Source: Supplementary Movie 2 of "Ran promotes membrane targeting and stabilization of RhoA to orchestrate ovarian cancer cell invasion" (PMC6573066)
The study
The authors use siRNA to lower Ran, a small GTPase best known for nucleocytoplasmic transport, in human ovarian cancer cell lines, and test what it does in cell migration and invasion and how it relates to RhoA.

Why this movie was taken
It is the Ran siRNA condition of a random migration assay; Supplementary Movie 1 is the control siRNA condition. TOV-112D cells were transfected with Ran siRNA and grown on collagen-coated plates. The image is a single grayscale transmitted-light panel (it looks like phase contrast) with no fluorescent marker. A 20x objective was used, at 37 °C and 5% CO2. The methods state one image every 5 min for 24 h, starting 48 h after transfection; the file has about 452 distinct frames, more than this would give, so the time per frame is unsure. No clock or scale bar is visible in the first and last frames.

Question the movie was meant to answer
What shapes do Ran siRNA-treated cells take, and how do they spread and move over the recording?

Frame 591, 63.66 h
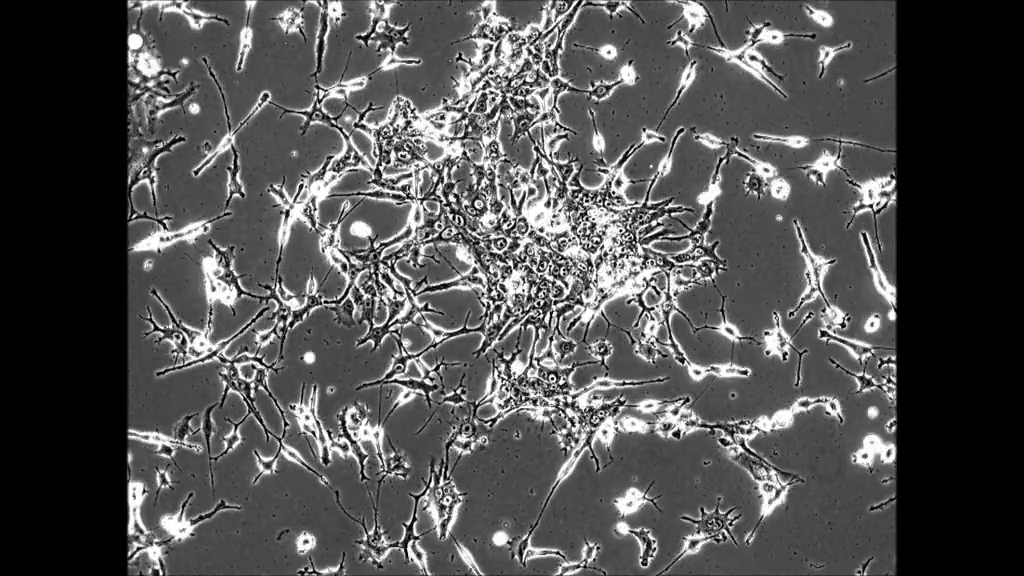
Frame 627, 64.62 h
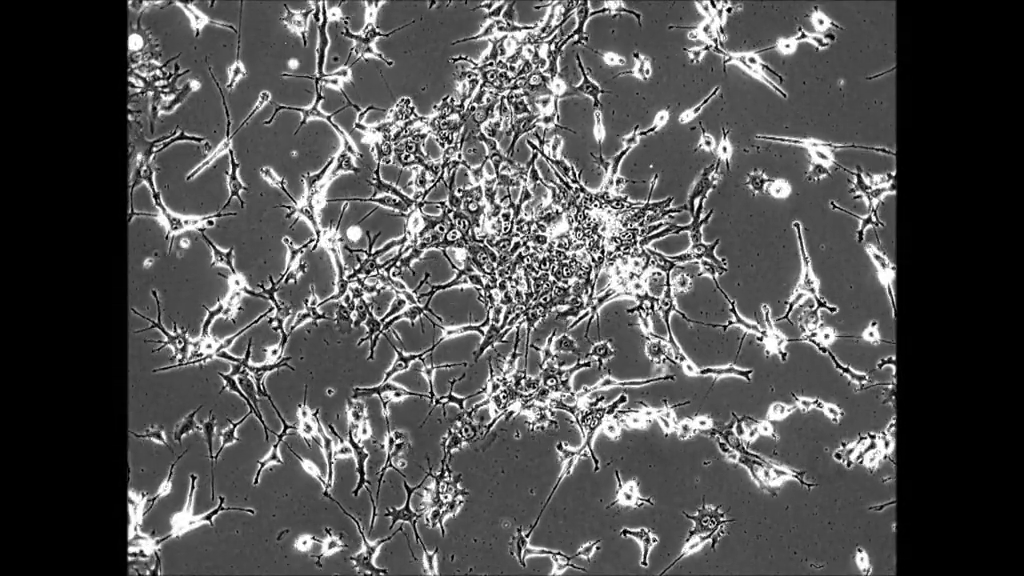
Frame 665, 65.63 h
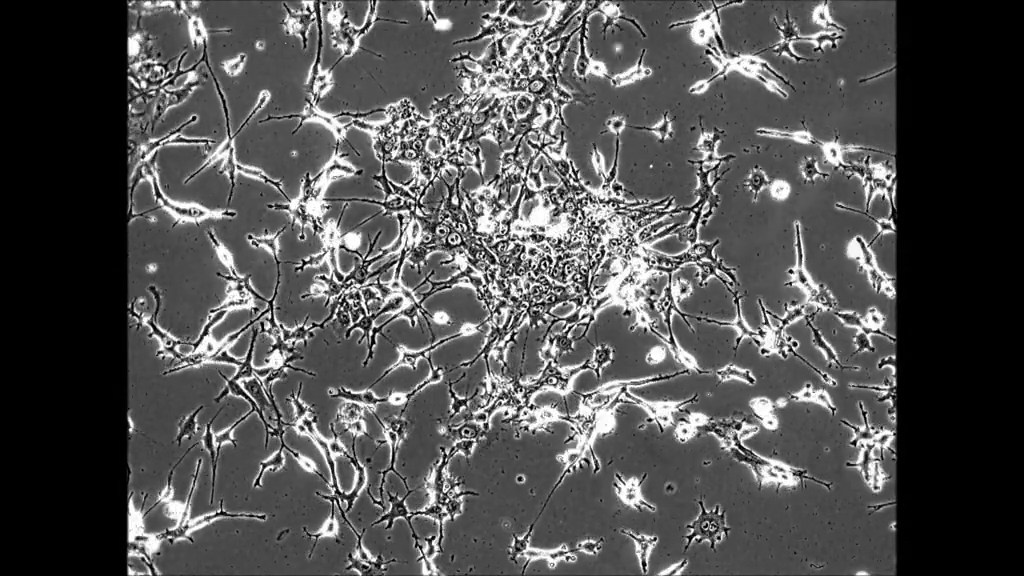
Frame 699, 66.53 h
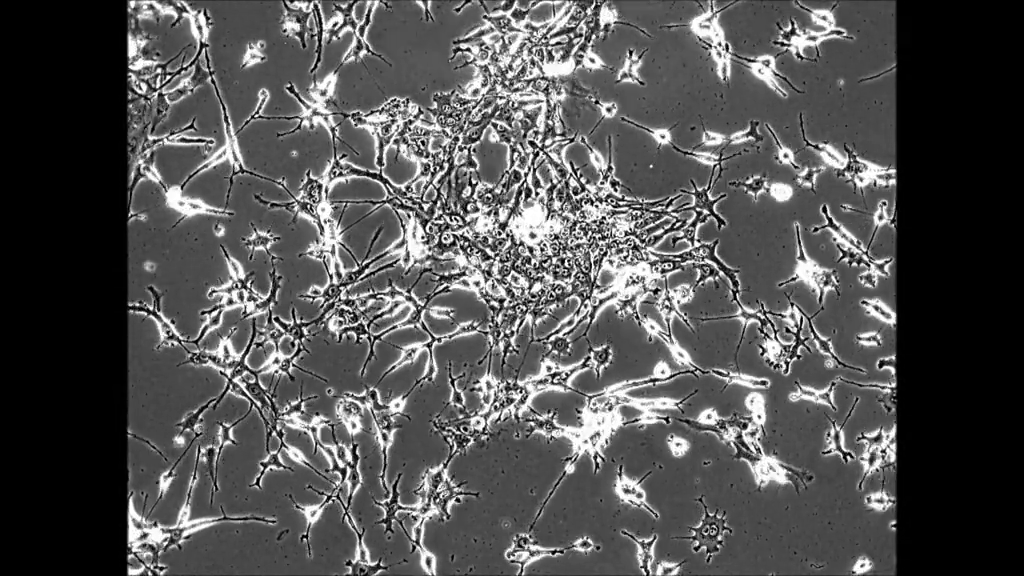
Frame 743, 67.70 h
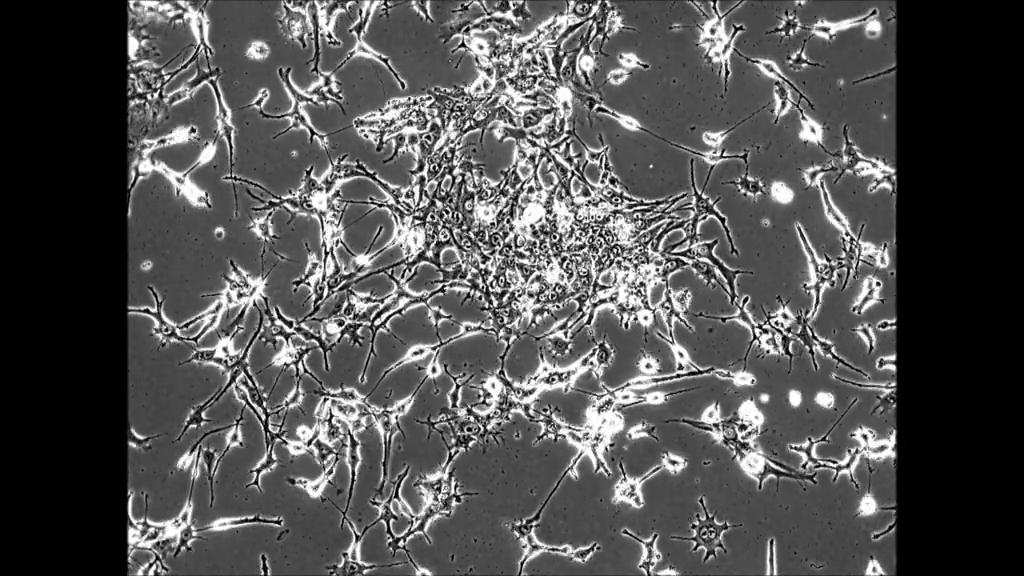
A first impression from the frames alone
One arm tip appears to stay at the same substrate spot for about 8 nominal hours while everything below it is rebuilt. Seen in the sampled close-ups: from about 63.7 h to the end, an upward arm ends at nearly the same place, while the body below lengthens, forks, collapses into a bright compact cell, respreads, loses and gains partners, and joins a bridge. Inference: this is an unusually long-lived adhesion, acting as a fixed pivot the cell repeatedly pulls against. Most other links here fail within minutes to hours, so adhesion lifetimes may fall into two classes. It could instead be a collagen bundle or surface defect pinning the tip, or different cells using the same spot in turn.

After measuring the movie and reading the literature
One cell arm tip stays put for hours
After its link to a neighbour broke, one arm of a cell in the Ran siRNA movie kept its tip at almost the same spot in all 158 remaining distinct frames while the arm swung and the cell body changed shape; what holds the tip was not tested.

What could not be tested comes first: the movie has no adhesion marker, force measurement, collagen image or rescue, so what holds the tip, and whether RhoA loss is the cause, are inferences.

The observation itself holds, for one arm of one cell. When a thread linking the cell to a round pair broke, the stump did not withdraw. Its tip is visible in all 158 distinct frames from 591 to the end, without a visible gap, regrowth or replacement by another cell. It lies within about 7 pixels of its median position in 95% of frames, with a slow creep of about 8 pixels. Meanwhile the arm swings through about 50 degrees, and its base wanders about three times as far as the tip. Stage drift and repeated frames do not explain this.

The interpretation is only partly supported. A lasting attachment at the tip is the simplest reading, but a hidden collagen bundle or a nearly passive, slowly retracting cell remain possible. The claim that the cell repeatedly pulls on the tip is untested. The tip is not unique: of the 12 longest automatically found candidates in this movie, 5 were clearly held tips on 4 cells, of which only two were long arms. Lifetimes form a smooth, long-tailed distribution without a gap, so two adhesion classes are not supported, although the contaminated tracks cannot exclude overlapping ones.

I earlier suspected that a pre-existing knob on the thread became the anchor. Frame by frame, a knob is seen at 587 but is not evident at 585 or 589, and similar beads occur elsewhere. The idea rests on one break and is now rated lower.

With contrast roughly matched and the same settings, long dwells were commoner in the Ran siRNA movie than in the control (101 against 10 at 80 steps or more). With one movie per condition, many false endpoints and incomplete detection, this suggests but does not show an effect of Ran loss.

The source paper describes trailing projections and likens them to disrupted RhoA signalling, shows tails in Supplementary Fig. 1b and plots speed and paths in Fig. 5a; it does not report tip persistence. Failure of extensions to retract when Rho signalling is low is known in prostate cancer cells (PMC3522597), where focal adhesions were reduced, and in monocytes and macrophages (PMC4848558). What is left as new is one measured, hours-long hold of an arm tip after a thread broke: a modest new case of a known kind.

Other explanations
Collagen bundle or surface defect (about 15%): transmitted light cannot show collagen. Against: nothing but specks at the spot in the median of frames 1-590, and the tip creeps.
Slow retraction of a poorly motile or sick cell, nothing special at the tip (about 10%): the 8 px creep and the paper's reduced motility fit; the greater movement of the base argues against.
Different cells using the spot in turn: not seen in 158 of 158 frames, under 2%.
Retraction and regrowth between frames: not seen at the sampled rate; shorter events cannot be excluded, under 3%.
Drift or repeated frames: excluded.

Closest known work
Nearest opened: PMC3522597 (passages), KAI1/CD82 in Du145 prostate cancer cells: long extensions shown by time-lapse to arise from lack of contractile retraction, with growth-factor-stimulated RhoA activity blocked. Same: unretracted extensions in cancer cells with low Rho signalling. Differs: perturbation, 3 h of imaging, and vinculin and paxillin adhesions were reduced there, which does not favour a strong adhesion.
PMC4848558 (opened, passages): monocytes and macrophages; loss of RhoA/RhoB impairs tail and membrane retraction. Differs: cell type, and increased body motility.
PMC6573066 (source, opened): same movie; tails reported, tip persistence not.
PMC3136503, PMC4491829 (not opened): marker-based focal adhesion dynamics.
Left as new: the measured hours-long hold of one phase-contrast arm tip after a thread broke. PMC4215254 could not be opened.

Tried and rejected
Dark-pixel tip tracker locked onto dust. First endpoint detector found the target in 4% of frames; its replacement in 94%. Automatic tracks are not a census: only 5 of 12 viewed were clear held tips.
Control comparison: with the Ran movie scaled to about control contrast and the same detector settings, dwells >=80 steps were 101 (Ran) against 10 (control), >=100 were 31 against 1, >=150 were 5 against 0. Against relying on it: the scaled Ran movie detects the target in only 68% of frames, candidates were not hand-checked after scaling, density differs, there is one movie per condition, and the drift correction of the control (about 30 px) may be biased by cell motion. Without drift correction the control had 25 tracks lasting >=80 steps and 5 lasting >=100 (track length, not dwell).
Two lifetime classes and a stable knob before the break: not supported.

